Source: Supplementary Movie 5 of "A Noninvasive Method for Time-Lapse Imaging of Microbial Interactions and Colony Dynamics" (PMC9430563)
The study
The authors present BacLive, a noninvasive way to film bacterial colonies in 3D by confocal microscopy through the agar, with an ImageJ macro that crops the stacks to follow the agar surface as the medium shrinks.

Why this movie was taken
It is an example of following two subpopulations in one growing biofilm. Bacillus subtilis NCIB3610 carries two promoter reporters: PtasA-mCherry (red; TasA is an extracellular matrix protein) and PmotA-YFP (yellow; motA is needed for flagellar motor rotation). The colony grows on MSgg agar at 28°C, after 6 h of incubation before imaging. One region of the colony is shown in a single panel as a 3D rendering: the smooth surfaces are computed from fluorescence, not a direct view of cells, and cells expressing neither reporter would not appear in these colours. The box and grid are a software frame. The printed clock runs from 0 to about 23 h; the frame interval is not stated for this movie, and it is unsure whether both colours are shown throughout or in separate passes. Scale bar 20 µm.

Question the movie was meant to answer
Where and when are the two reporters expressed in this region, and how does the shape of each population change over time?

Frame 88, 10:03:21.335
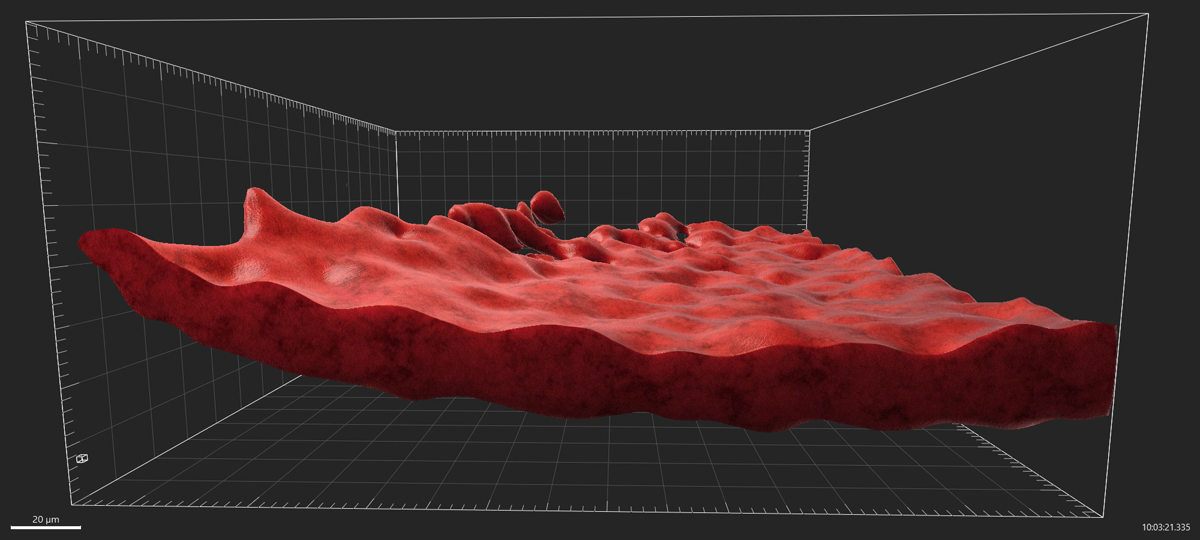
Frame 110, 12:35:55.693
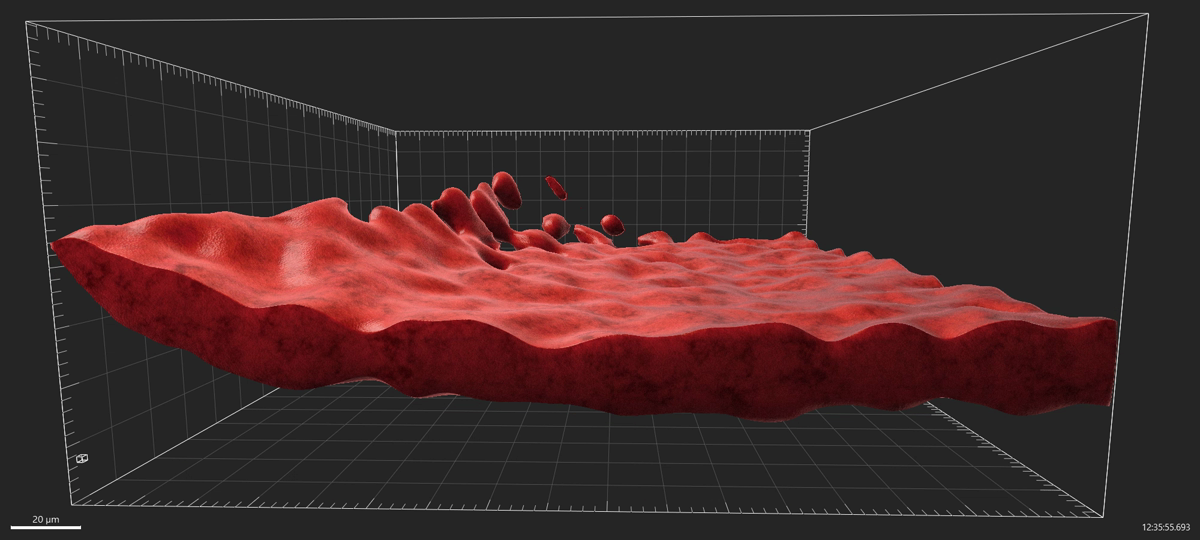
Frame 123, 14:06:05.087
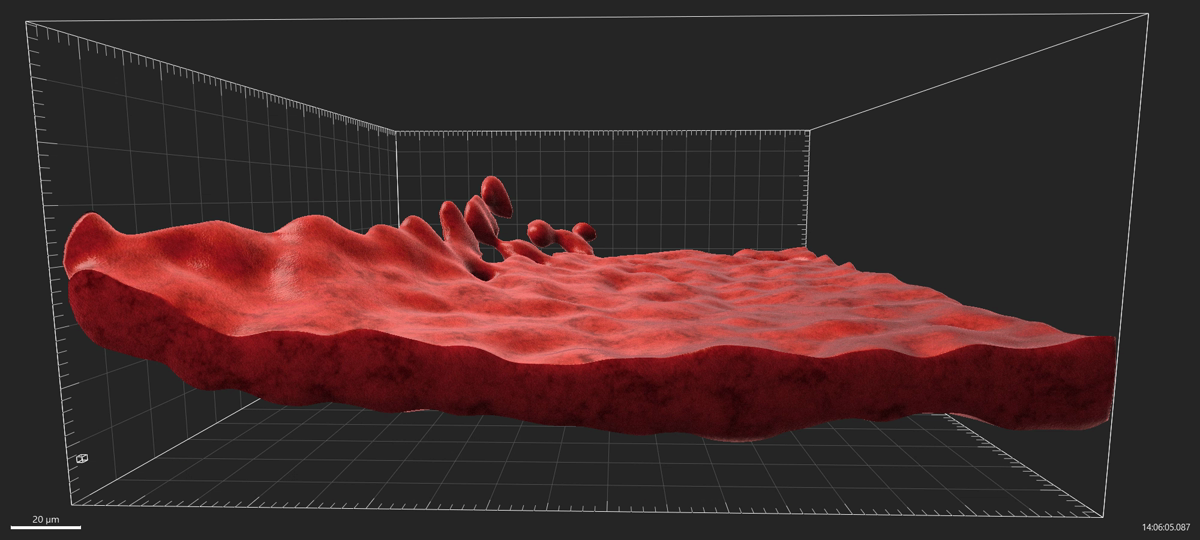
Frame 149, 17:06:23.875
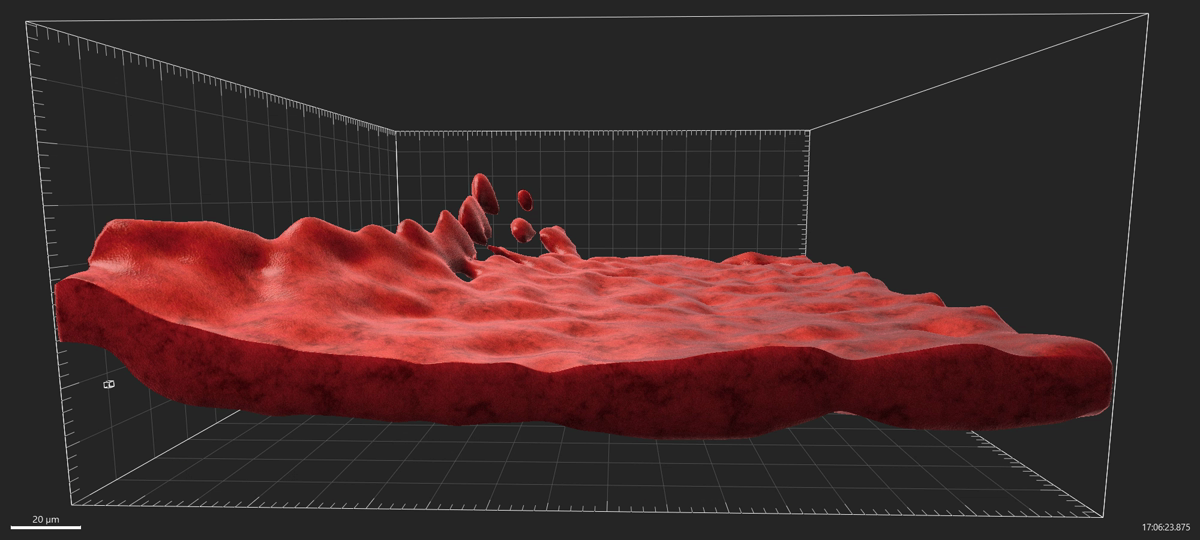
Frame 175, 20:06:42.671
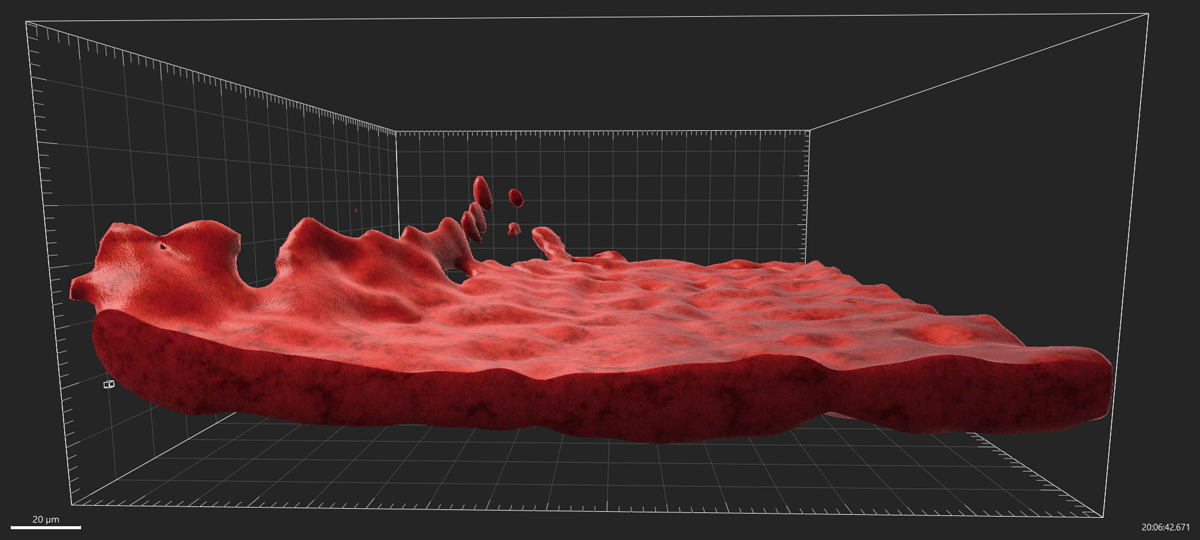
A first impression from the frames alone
Evenly spaced comb of parallel ridges crosses the matrix margin. From about 9:35 the raised margin carries several parallel fin-like ridges that lean the same way. By eye their spacing is similar to the layer's thickness, and they run up the wrinkle wall rather than along it. The notes call them ridges but do not explain their regularity. A repeated spacing suggests a secondary buckling mode under compression along the fold, or stripes of high and low tasA expression. Thin films bonded to a soft layer are known to buckle at a characteristic wavelength; applying that here is inference. The later holes open in the troughs or at ridge bases, so this pattern may set where the layer fails.

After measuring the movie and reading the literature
Finger-like ridges on a matrix-gene reporter surface
In the one biofilm wrinkle filmed, six lasting ridges do appear on the rendered matrix-gene reporter surface, but their true spacing varies about 1.7-fold and nothing tested shows buckling; a smoothed rendering of patchy fluorescence is the likeliest, though unproven, source.

A biofilm wrinkle is a fold of the colony; here the matrix-gene reporter PtasA-mCherry is rendered as a red shell climbing one flank. The first reader saw an evenly spaced comb of ridges and proposed buckling or expression stripes. The deciding tests (the raw red volume, a second wrinkle, mutants, stiffer agar) cannot be run here, and my own simulation went partly against the explanation I prefer.

Six ridges are present. They appear in the main movie and in a companion rendering of the same region from the opposite side, which is not a replicate. The movie holds 47 distinct volumes. Crests shift until about 12.6 h, then hold: four of six are found in 16 of 16 volumes, two in 13 of 16. The flat red layer freezes at about the same time, so persistence is not special to ridges.

Spacing was measured by solving both cameras from the box edges; the fit matches the scale bar within 1%. Five gaps at 15 h run from 14 to 22 um, and five at 13 h from 14 to 23 um, in a layer about 11 um thick. Tips were hand-picked and gap errors reach about 4 um, so moderate regularity is neither shown nor excluded. Smoothed one-dimensional noise is as even in about 10-20% of runs. But a three-dimensional simulation of random patches matched spacing and evenness together in only 0-3% of windows in the adequately sampled settings. Random placement is therefore incomplete.

The paper's fluorescence images favour patchiness over fins. Fig. 4E is speckled at 16 and 22 h. Supplementary Fig. 1A shows red signal rising as a thin speckled sheet that fades upslope over a dark region, with no regular stripes; it is not stated to be this region. Smoothing and thresholding such a sheet could make fins; this is inferred. I give it 50%, real expression clusters 30%.

Buckling gets 10%. The grey envelope enclosing the red layer bends broadly rather than once per ridge, but this is by eye, its segmentation is undefined, and my numerical trace failed.

Three of three main holes open between crests. Fading would do the same, since low places drop below threshold first; crests vanish later too. Mechanical failure is untested.

The paper reports only that TasA cells coincide with wrinkle formation. The nearest opened result is transverse secondary ridging in V. cholerae pellicles, at far larger scale. What might be new is a 14-23 um patch spacing on one flank, and it needs the raw data.

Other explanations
(1) Real clusters or stripes of higher PtasA expression running upslope, about 30%. For: crests hold position over 13-16 of 16 volumes, appear in two renderings, and random placement under-predicts their evenness. Against: no stripes visible in Fig. 4E or Supplementary Fig. 1A. Shades into the leading account.
(2) Secondary mechanical buckling, about 10%. For: spacing 1.3-2 layer thicknesses; transverse secondary ridges are known in V. cholerae pellicles. Against: in s0007 the grey envelope bends in broad folds with one or two creases, not one per ridge. That is a judgement by eye; the grey segmentation and smoothing are undefined and my rim trace failed. Never directly tested.
(3) Axial blur, z-crop stepping or other imaging effect without real patches, about 10%. For: margin height jumps ~5-15 px between volumes; vertical streaking in Fig. 4E. Against: crest x-positions hold while height jumps, so stepping alone does not make them.

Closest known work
PMC8157956 (opened, passages), nearest: V. cholerae pellicles develop curved ridges transverse to primary wrinkles. Same: ridges crossing a primary wrinkle. Differs: species, liquid interface, primary wavelength ~600 um, whole-film relief rather than a reporter surface.
PMC8609973 (opened, passages): tapA and motility reporters in sections of NCIB3610 colonies on MSgg; tapA expression is heterogeneous. Same strain, medium and operon; no comb in passages read.
PMC10661151 (opened, passages): motile cells beneath matrix producers; dead cells under wrinkles. No ridges in passages read.
Left as new: only a possible ~14-23 um patch spacing of PtasA signal along one wrinkle flank, unverified in raw data.

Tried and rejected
Strict even spacing: not supported (1.6-1.7-fold range). Spacing equal to thickness: rejected (17.6-19.3 against ~11 um). Repeated frames: real (47 volumes) but ridges persist across 13-16 of 16 independent volumes. Z-crop stepping as sole cause: rejected. Grey-rim smoothness trace: failed, not used. Random-patch simulation: failed to match spacing and evenness together (0-3% in the adequately sampled settings), which lowered my leading explanation from 65% to 50%.

